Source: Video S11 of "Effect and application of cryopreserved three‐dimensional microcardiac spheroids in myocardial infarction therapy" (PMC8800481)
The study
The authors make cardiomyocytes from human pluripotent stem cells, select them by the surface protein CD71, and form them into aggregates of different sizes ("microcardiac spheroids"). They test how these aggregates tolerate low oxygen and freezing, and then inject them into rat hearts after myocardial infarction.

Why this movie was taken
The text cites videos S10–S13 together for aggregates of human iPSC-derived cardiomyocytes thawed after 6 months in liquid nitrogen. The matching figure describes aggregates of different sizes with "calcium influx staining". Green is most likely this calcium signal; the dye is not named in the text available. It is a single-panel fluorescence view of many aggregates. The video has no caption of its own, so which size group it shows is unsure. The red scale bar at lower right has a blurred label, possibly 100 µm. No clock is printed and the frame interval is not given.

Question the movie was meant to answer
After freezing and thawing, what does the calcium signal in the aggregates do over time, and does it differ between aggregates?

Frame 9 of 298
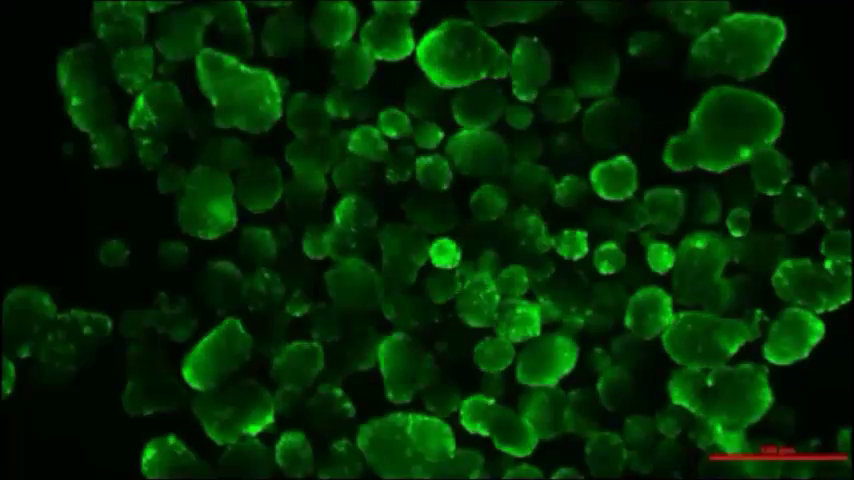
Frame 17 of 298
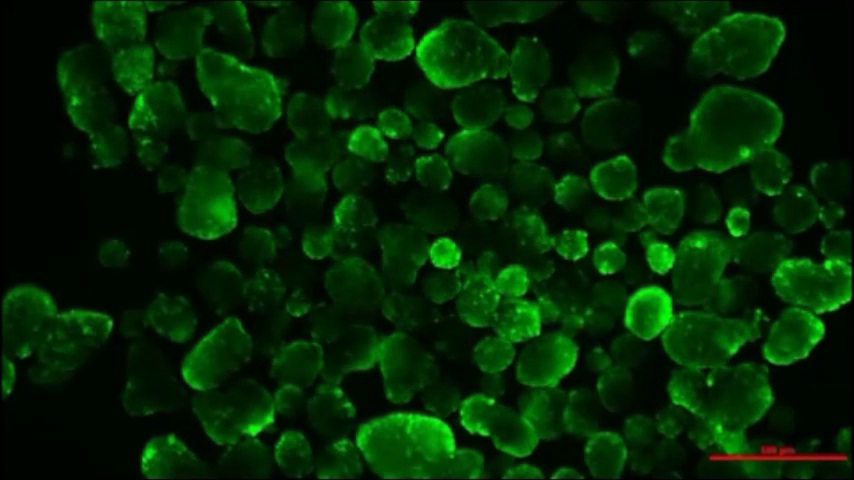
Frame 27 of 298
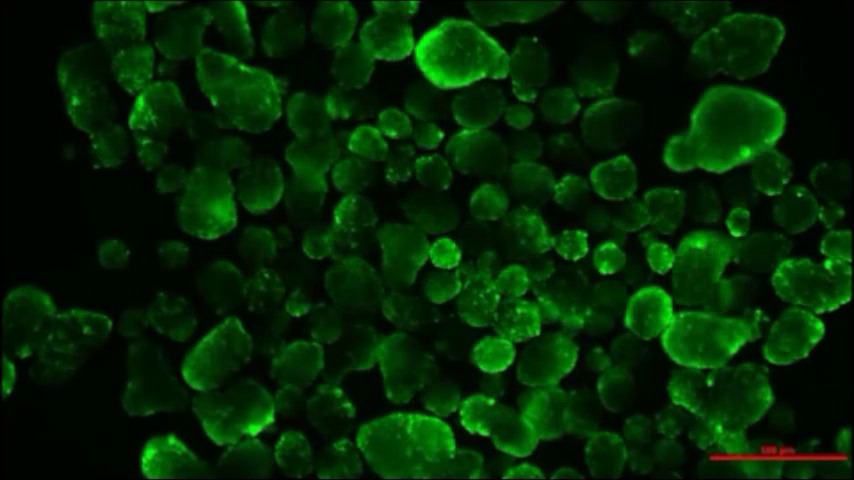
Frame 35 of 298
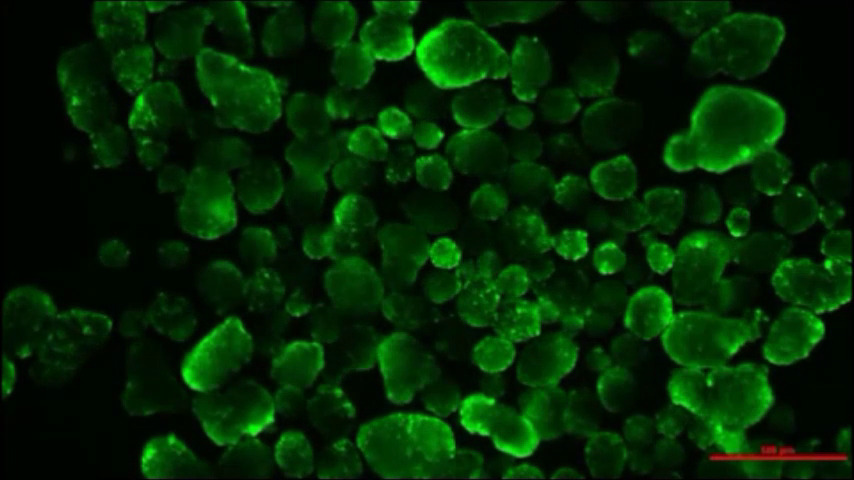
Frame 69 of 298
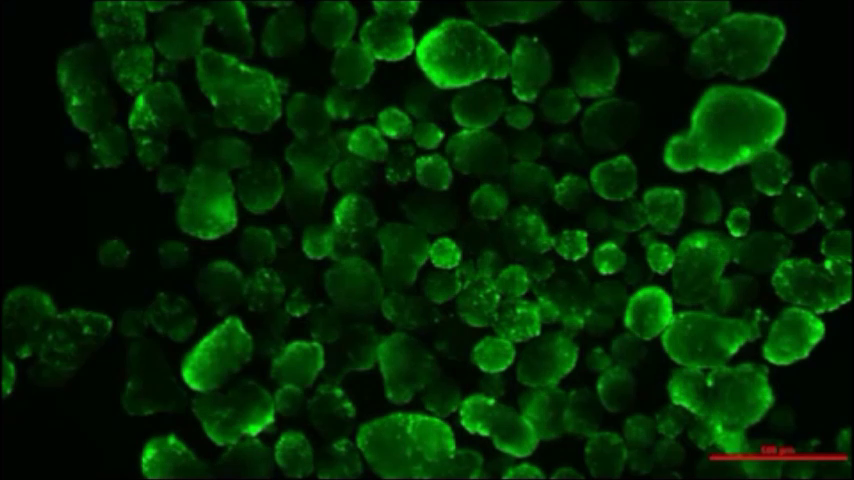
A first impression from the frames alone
Two aggregates that do not touch flare together on nearly every cycle, at a period slower than most of the field. Seen in frames: both bodies are bright at about frames 9, 43-51, 85, 128, 162, 196, 238 and 281, and both are dim between. That is eight shared flares about 39 frames apart, against roughly 34-36 for many other bodies. The notes gave both a period near 40 but did not report that their phases stay matched. Inference: staying in step for seven intervals needs periods equal to within a few percent, or a hidden link such as out-of-focus tissue underneath, a mechanical path through the packed bodies, or a shared drive. Chance is a serious rival, because dozens of bodies give hundreds of possible pairs.

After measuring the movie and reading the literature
Two heart-cell clumps only briefly look synchronised
Two separate clumps of heart cells that seem to flash together actually shift in timing from beat to beat, and a packed field of clumps beating at their own rates produces about this many such look-alike pairs by chance.

Untested first: no other opened movie shows calcium (0 of 3), and nothing here perturbs the aggregates or looks beneath them. Physical coupling can be judged only by timing.

Thawed heart-cell aggregates flash green as they beat. The first reader saw two separate ones, a rounded and an oval body, flare together for eight beats and asked whether something links them.

The shared flares are real in a loose sense. The 298 frames contain 46 different images, about six per beat. In 8 of 8 beats at least one image catches both bodies above half maximum. Both are slow, about 38-39 frames per beat against a field median near 31.5.

The matched phase is not there. The oval body starts about 0.6 image after the rounded one for three beats, catches up over the next two, and ends level or slightly ahead. The trend is -0.128 image per beat by image number and -0.096 by hold time, unchanged when the masks are shrunk; none of 72 simulated locked pairs fell below -0.047. Cross-correlation gives 0.50, 0.20 and 0.00 image in successive thirds, while halves of single bodies kept a constant lag in 8 of 8.

Chance supplies such pairs. Among 5,260 separated pairs of 105 bodies, 142 share a bright image on every beat; random phases give 140. This pair ranks 135th. The only count outside its expected range, at 0.20 cycle, shows slightly fewer matched pairs than chance, 210 against 241.

Evidence against my reading deserves equal space. The lag does not slide evenly: the last four values lie near zero, as if the oval body had been pulled in. Independent beats do this in about 5% of runs. Asked of the whole field, such convergence occurs in 2 pairs against 4.45 expected, and the reverse in 7 against 4.5, so pull-in is not a property of this field, though for this single pair it stays open. The periods differ by only 1-3% depending on method, and touching pairs gave no clear coupling to serve as a positive control.

The best account is independent pacemakers of similar period. The paper shows this field only as a still in Figure 1F and discusses survival, not timing. Independent beating with phase overtaking in unconnected human cardiac spheroids is already in PMC8313529, which also shows that a shared plate can synchronise them without contact. The finding is ordinary.

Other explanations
1) Stable lock through hidden tissue or a conducting path (about 1%): predicts constant lag; not seen in 1 of 1 pair. Bridging tissue itself cannot be excluded, as depth was not imaged.
2) Weak mechanical pull-in that ends in lock (about 5%): fits the uneven lag (0.6, then near zero). Test run field-wide: pairs starting at least 0.4 image apart and ending within 0.17 for four beats number 2 (R-O meets the rule), against 4.45 expected from shuffled intervals with random phase (20 surrogates, range 1-9); the opposite, near-zero then apart, is 7 against 4.5 (range 1-10). So there is no excess of convergence. Against too: the last beat passes zero (-0.16 or -0.04). Cannot be excluded for this one pair, as the movie ends.
3) Shared drive (<1%): would affect the field; periods span about 3.6-6.7 images.
4) Coarse sampling (contributes): lags under one image look simultaneous in a few held still frames. It explains the apparent match, not the drift, which survives both clocks and three mask sizes.

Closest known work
PMC8313529 (opened): human iPSC cardiac spheroids without compression beat independently (0.86 and 1.54 Hz; another pair 0.73 and 0.68 Hz), and one overtakes the other in phase; a shared movable plate then synchronises them without direct contact. Same: separate spheroids, unequal rates, phase overtaking. Differs: two spheroids with fibroblasts, contraction rather than calcium, deliberate mechanical link. Left as new here: only that it is seen in a large field of thawed aggregates.
PMC8178324 (opened in part): beat intervals of clusters and synchrony after physical attachment. PMC5929561 (opened, a check, searched words not found; abstract only used): fusion of cardiac spheroids. PMC517946 (abstract only): independent myocytes interact after contact.

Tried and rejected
Locked phase: rejected on both clocks, three mask sizes and 72 locked simulations. Excess of matched distant pairs: none. Near pairs (gap up to 4 px, 139 pairs) show no significant excess either: 5 against 2.9 within 0.10 cycle, p 0.16, so touching gave no positive control for coupling. Pull-in across the field: 2 against 4.45. Artefacts: saturation 0.002% of pixels; slow trends removed by a quadratic. Weakness: the fitted rise time sits at its upper bound, so absolute onsets and quoted fit errors are soft; differences between bodies and the model-free lags are safer. One O onset before the record (-3.01) was discarded. S10 motion periods unusable, spectral peaks weak. Larger regions were slower (Spearman 0.34), not pursued: some masks split or merge bodies.

